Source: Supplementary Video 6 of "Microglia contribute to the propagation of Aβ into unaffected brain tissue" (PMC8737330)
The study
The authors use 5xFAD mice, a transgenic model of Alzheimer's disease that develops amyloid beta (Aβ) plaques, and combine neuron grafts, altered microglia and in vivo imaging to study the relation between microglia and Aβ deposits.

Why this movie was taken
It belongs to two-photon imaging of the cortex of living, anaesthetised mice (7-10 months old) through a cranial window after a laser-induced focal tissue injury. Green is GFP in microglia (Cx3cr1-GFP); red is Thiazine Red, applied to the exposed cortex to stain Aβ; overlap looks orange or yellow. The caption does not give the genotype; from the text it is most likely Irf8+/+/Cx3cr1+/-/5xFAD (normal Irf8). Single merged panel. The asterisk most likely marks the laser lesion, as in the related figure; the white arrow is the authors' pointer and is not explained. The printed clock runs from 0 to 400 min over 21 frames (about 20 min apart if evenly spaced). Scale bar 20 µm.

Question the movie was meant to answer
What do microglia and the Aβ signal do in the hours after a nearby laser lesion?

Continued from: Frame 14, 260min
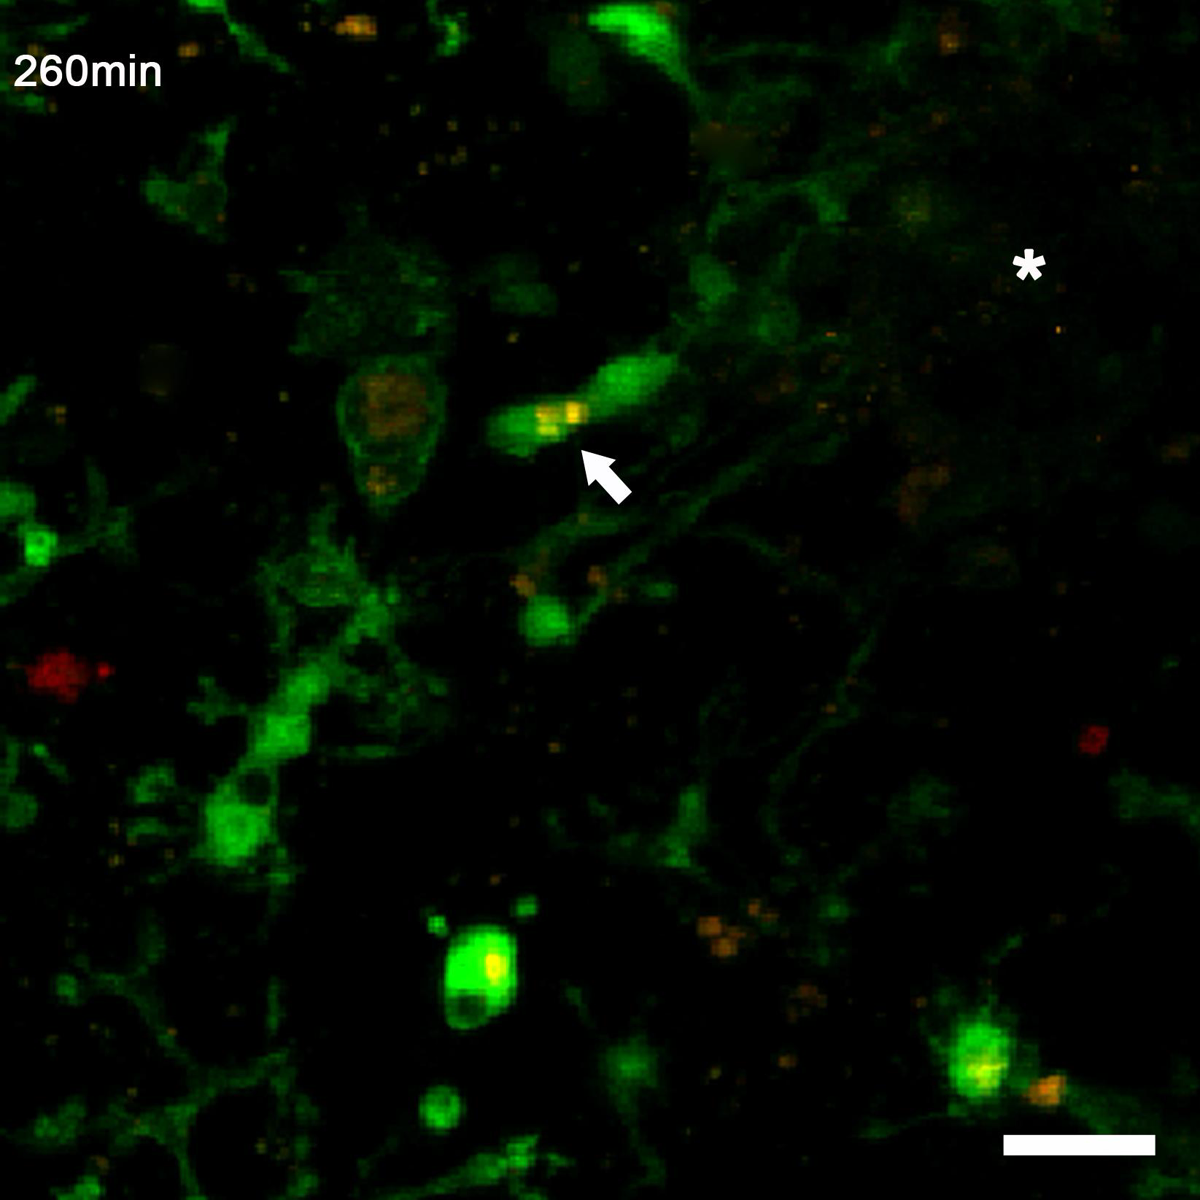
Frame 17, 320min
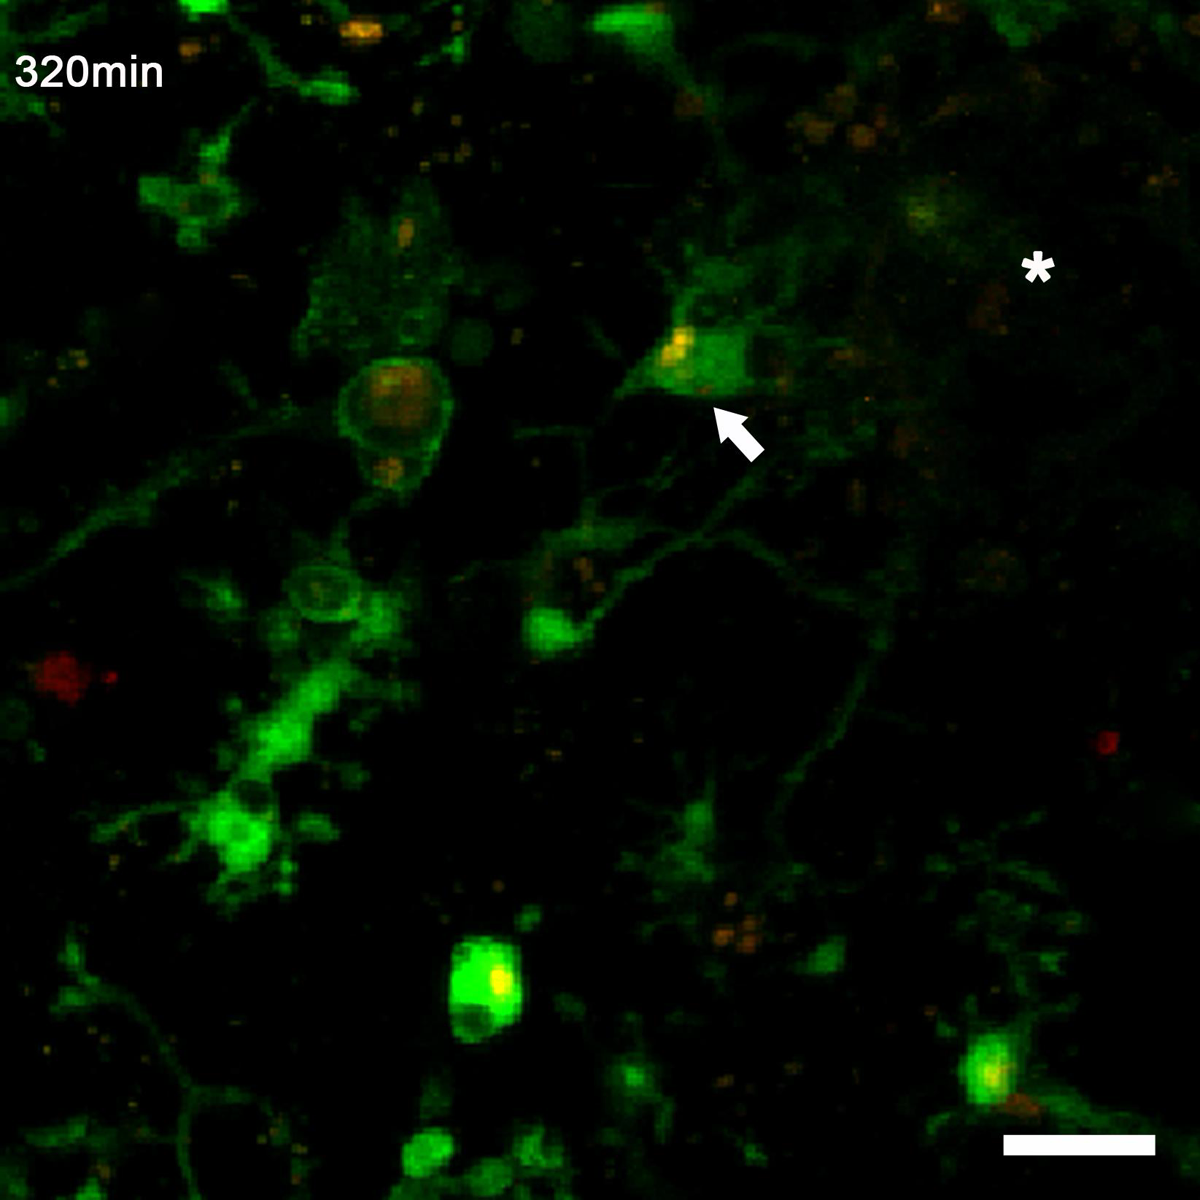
The arrowed microglion finishes its stride and slows, probably having reached tissue where it can anchor. Its Thiazine Red-positive inclusions advance about 12 µm by 280 min, then only about 5 µm in the next 40. Rear and front lobes merge by 300 min into one wedge-shaped soma with a thin tail, arguing strongly against division. By 320 min the body broadens, consistent with weaker rear contraction and renewed adhesion. Between it and the lesion, fine processes form loops about 10 µm across from 280 min, perhaps wrapping cell bodies in the damaged tissue. The soma is still about 45 µm from the asterisk, so it has approached the damage rather than filled it.

The inclusions stay compact at the soma's rear edge: the cell has brought its load closer to the lesion without visible release or digestion.

The single-trunk microglion keeps its ring, about 9 µm across, suggesting stable engulfment or wrapping of a cell-like body. Its proximal lobe sprouts short branches but does not migrate. The brightest loaded cell also remains stationary. The mobile particle near another rounded, loaded microglion now lies about 7 µm from that cell's centre, beside its main process; either the microglion is gathering it or a host cell has brought it there.

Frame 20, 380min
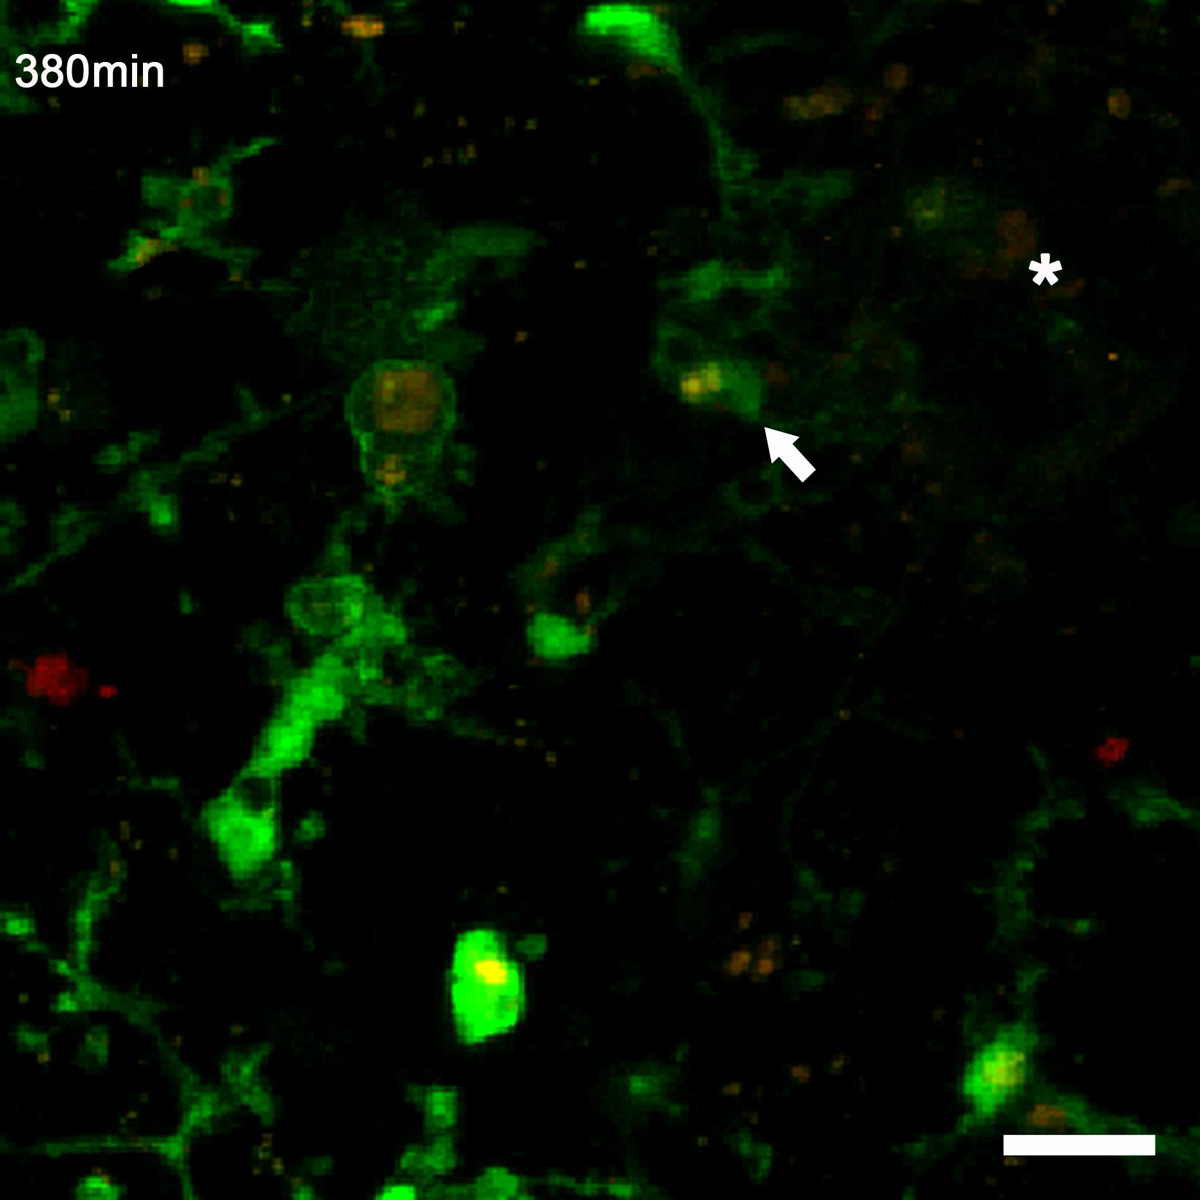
The arrowed microglion has parked, with its Thiazine Red-positive load still on board. The inclusions shift only a few micrometres, mostly by 340 min and partly shared with nearby deposits, then stay clustered on the side away from the lesion, about 48 µm from the asterisk. The cell has lost its thin tail, completing rear retraction. From 360 min a GFP-positive loop borders a dark space beside the soma, perhaps processes wrapping a cell body or vessel. Less of the soma is bright and the inclusions dim with it, so the cell is probably flattening or leaving the plane; digestion is not evident.

The tissue response is being redistributed. The V-shaped cell's long branch fades while its soma stays bright, suggesting withdrawal, though a focal shift could contribute. A rounded, loaded microglion on the far side of the V-shaped cell from the arrowed cell's starting point has by 340 min put up a branched process about 35 µm long, pointing toward the lesion, while its soma and inclusions stay where they are. A process response is thus still being recruited more than five hours into the movie.

The single-trunk microglion thickens its trunk and sprouts around its persistent ring, but neither lobe advances. The brightest loaded cell stays put.

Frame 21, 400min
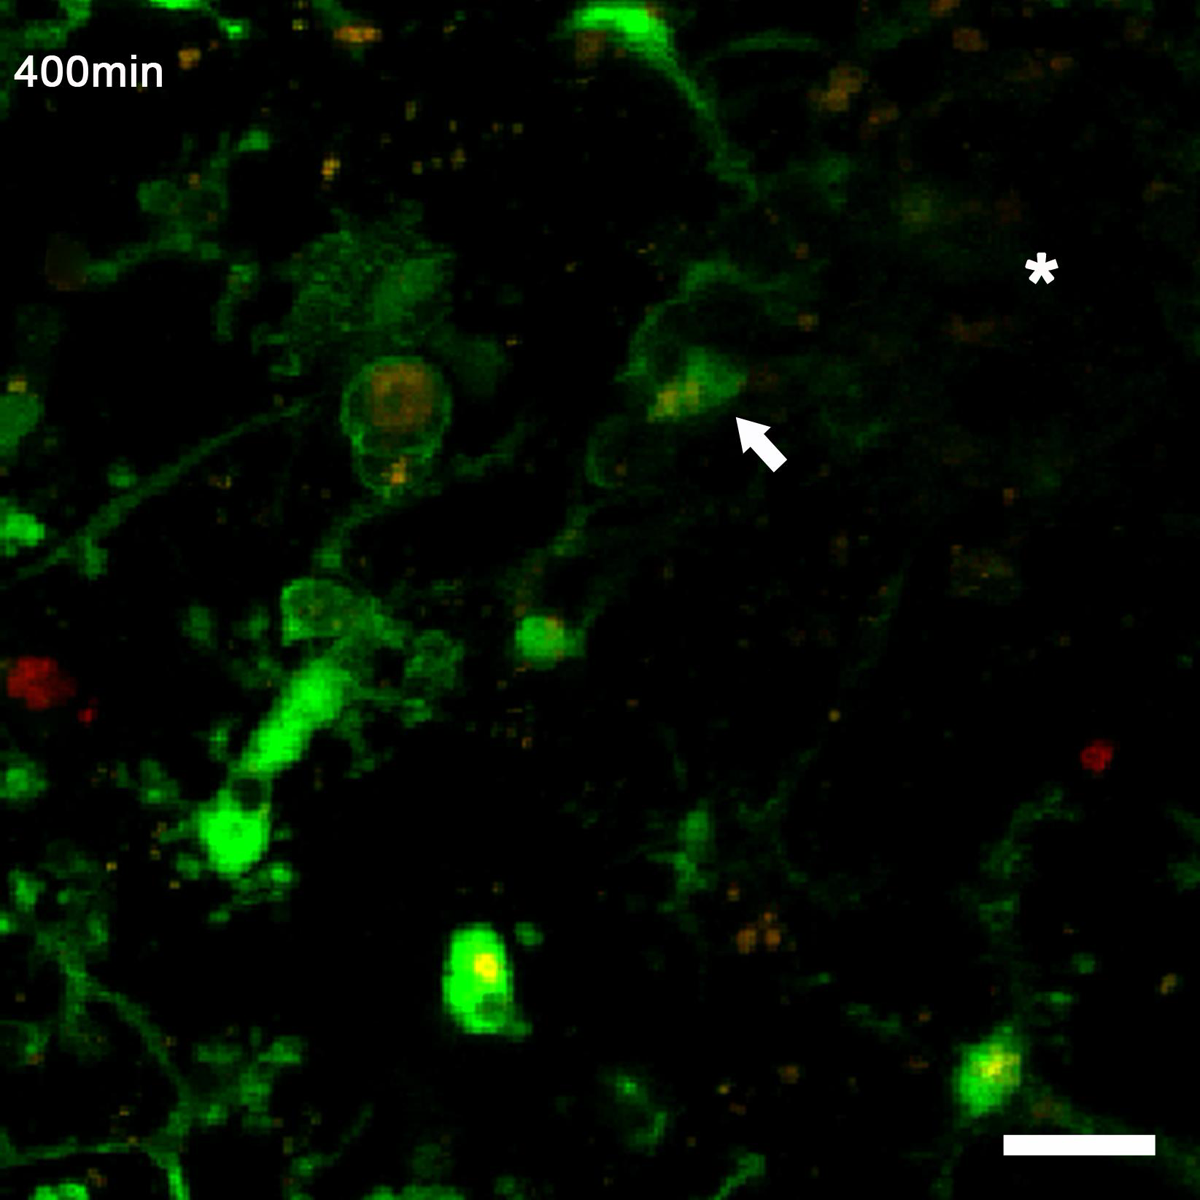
The arrowed microglion stays parked with its Thiazine Red-positive load. About half of the inclusions' small backward shift is shared by the free deposits, leaving perhaps 2-3 µm of true movement. The inclusions spread along the soma's rear edge but are not seen to be shed, and their signal drops by about a third in this last interval while the free deposits hold theirs. Granules sinking out of the plane would explain this most simply; breakdown cannot be excluded from one frame. The GFP-positive loop still arches over its dark space, supporting wrapping of a neighbouring structure. No sealed barrier has formed at the lesion in this plane, so the movie ends with cargo carried closer to damage, without demonstrated deposition or clearance.

The single-trunk microglion keeps remodelling in place. Its proximal lobe sprouts short, blob-tipped branches in several directions without advancing, while its distal ring flattens into a D-shaped pocket and another small pocket sharpens beside it. This probably reflects local actin-driven probing.

The broad GFP-positive sheet beside the larger ring persists and brightens, so it is a lasting structure rather than a passing one. The ringed material persists, and the brightest loaded cell remains in place.

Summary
Microglia survey cortex with motile processes, engulf material and can relocate when tissue is damaged. Between 0 and 60 min, neighbours of the lesion responded mainly with processes, while the arrowed microglion withdrew its fine branches and rounded up. From 80 to 160 min it stretched into a spindle and crept forward, with its Thiazine Red-positive inclusions following. From 160 to 280 min it migrated in an inchworm pattern behind a long leading process: the front advanced, the loaded rear stalled and then caught up, probably by actomyosin contraction. Front and rear had merged by 300 min. The cell then slowed and stayed parked until 400 min, about 44-49 µm from the asterisk. Its inclusions moved roughly 75 µm in all, cutting their distance from the asterisk from about 120 to 50 µm, while free deposits stayed nearly in place. The single-trunk cell remodelled locally, other loaded microglia stayed put, and no sealed barrier formed in this plane.

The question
The movie answers partly. It clearly shows a microglion moving toward the lesion with a Thiazine Red-positive load: the frames at 120, 220 and 320 min show the inclusions travelling with its body past stationary deposits. The 400 min frame shows them still inside or tightly attached though dimmer, so transport is supported, but neither release, new plaque formation nor clearance is demonstrated. One loaded cell made the journey here; in the companion Video 5 another loaded microglion travels to a lesion and joins a dense crowd of cells at its edge, so the behaviour is not unique. Without an unlesioned comparison, the movie cannot prove that injury caused the move. Lipofuscin is a real concern: free deposits emit only in the Thiazine Red channel, but ringed and clustered material also emits in the GFP channel, and the arrowed cell's own GFP prevents that test on its load. Most visible Aβ-like signal did not move toward the lesion; one particle, probably lipofuscin, shifted until it lay beside a stationary loaded microglion.

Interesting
1. The V-shaped microglion began about 75 µm from the asterisk, yet a cell starting about 118 µm away migrated. In other laser lesions too, the closest microglia send processes but travel little, while remote ones form a leading process and migrate, starting around 8 h and averaging about 3 µm per hour [PMC13476746]. The arrowed cell set off within 2-3 h and peaked near 45 µm per hour; the published average comes from images 4 h apart, so bursts would be smoothed. Whether amyloid load or disease state makes cells start earlier is open. Confidence is moderate, from one cell. Frequent imaging of loaded and unloaded cells at matched distances would test it.

2. The loaded rear lagged before the ringed material between 180 and 200 min, then surged. Cargo, the nucleus or tight spaces may limit speed. The stepwise motion is clear but its cause is speculative. Faster volumetric imaging with nuclear and lysosomal labels, comparing loaded and unloaded cells, would help.

3. Two GFP-positive rings enclosed material throughout without visible digestion, and the single-trunk cell kept a similar ring, from 40 min to the end, around apparently unstained material. The two-channel emission inside the first two favours wrapped, lipofuscin-bearing neurons over stalled phagocytosis of Aβ. Confidence in persistence is high, in identity low to moderate. Neuronal and lysosomal labels, or correlative electron microscopy, would distinguish them.

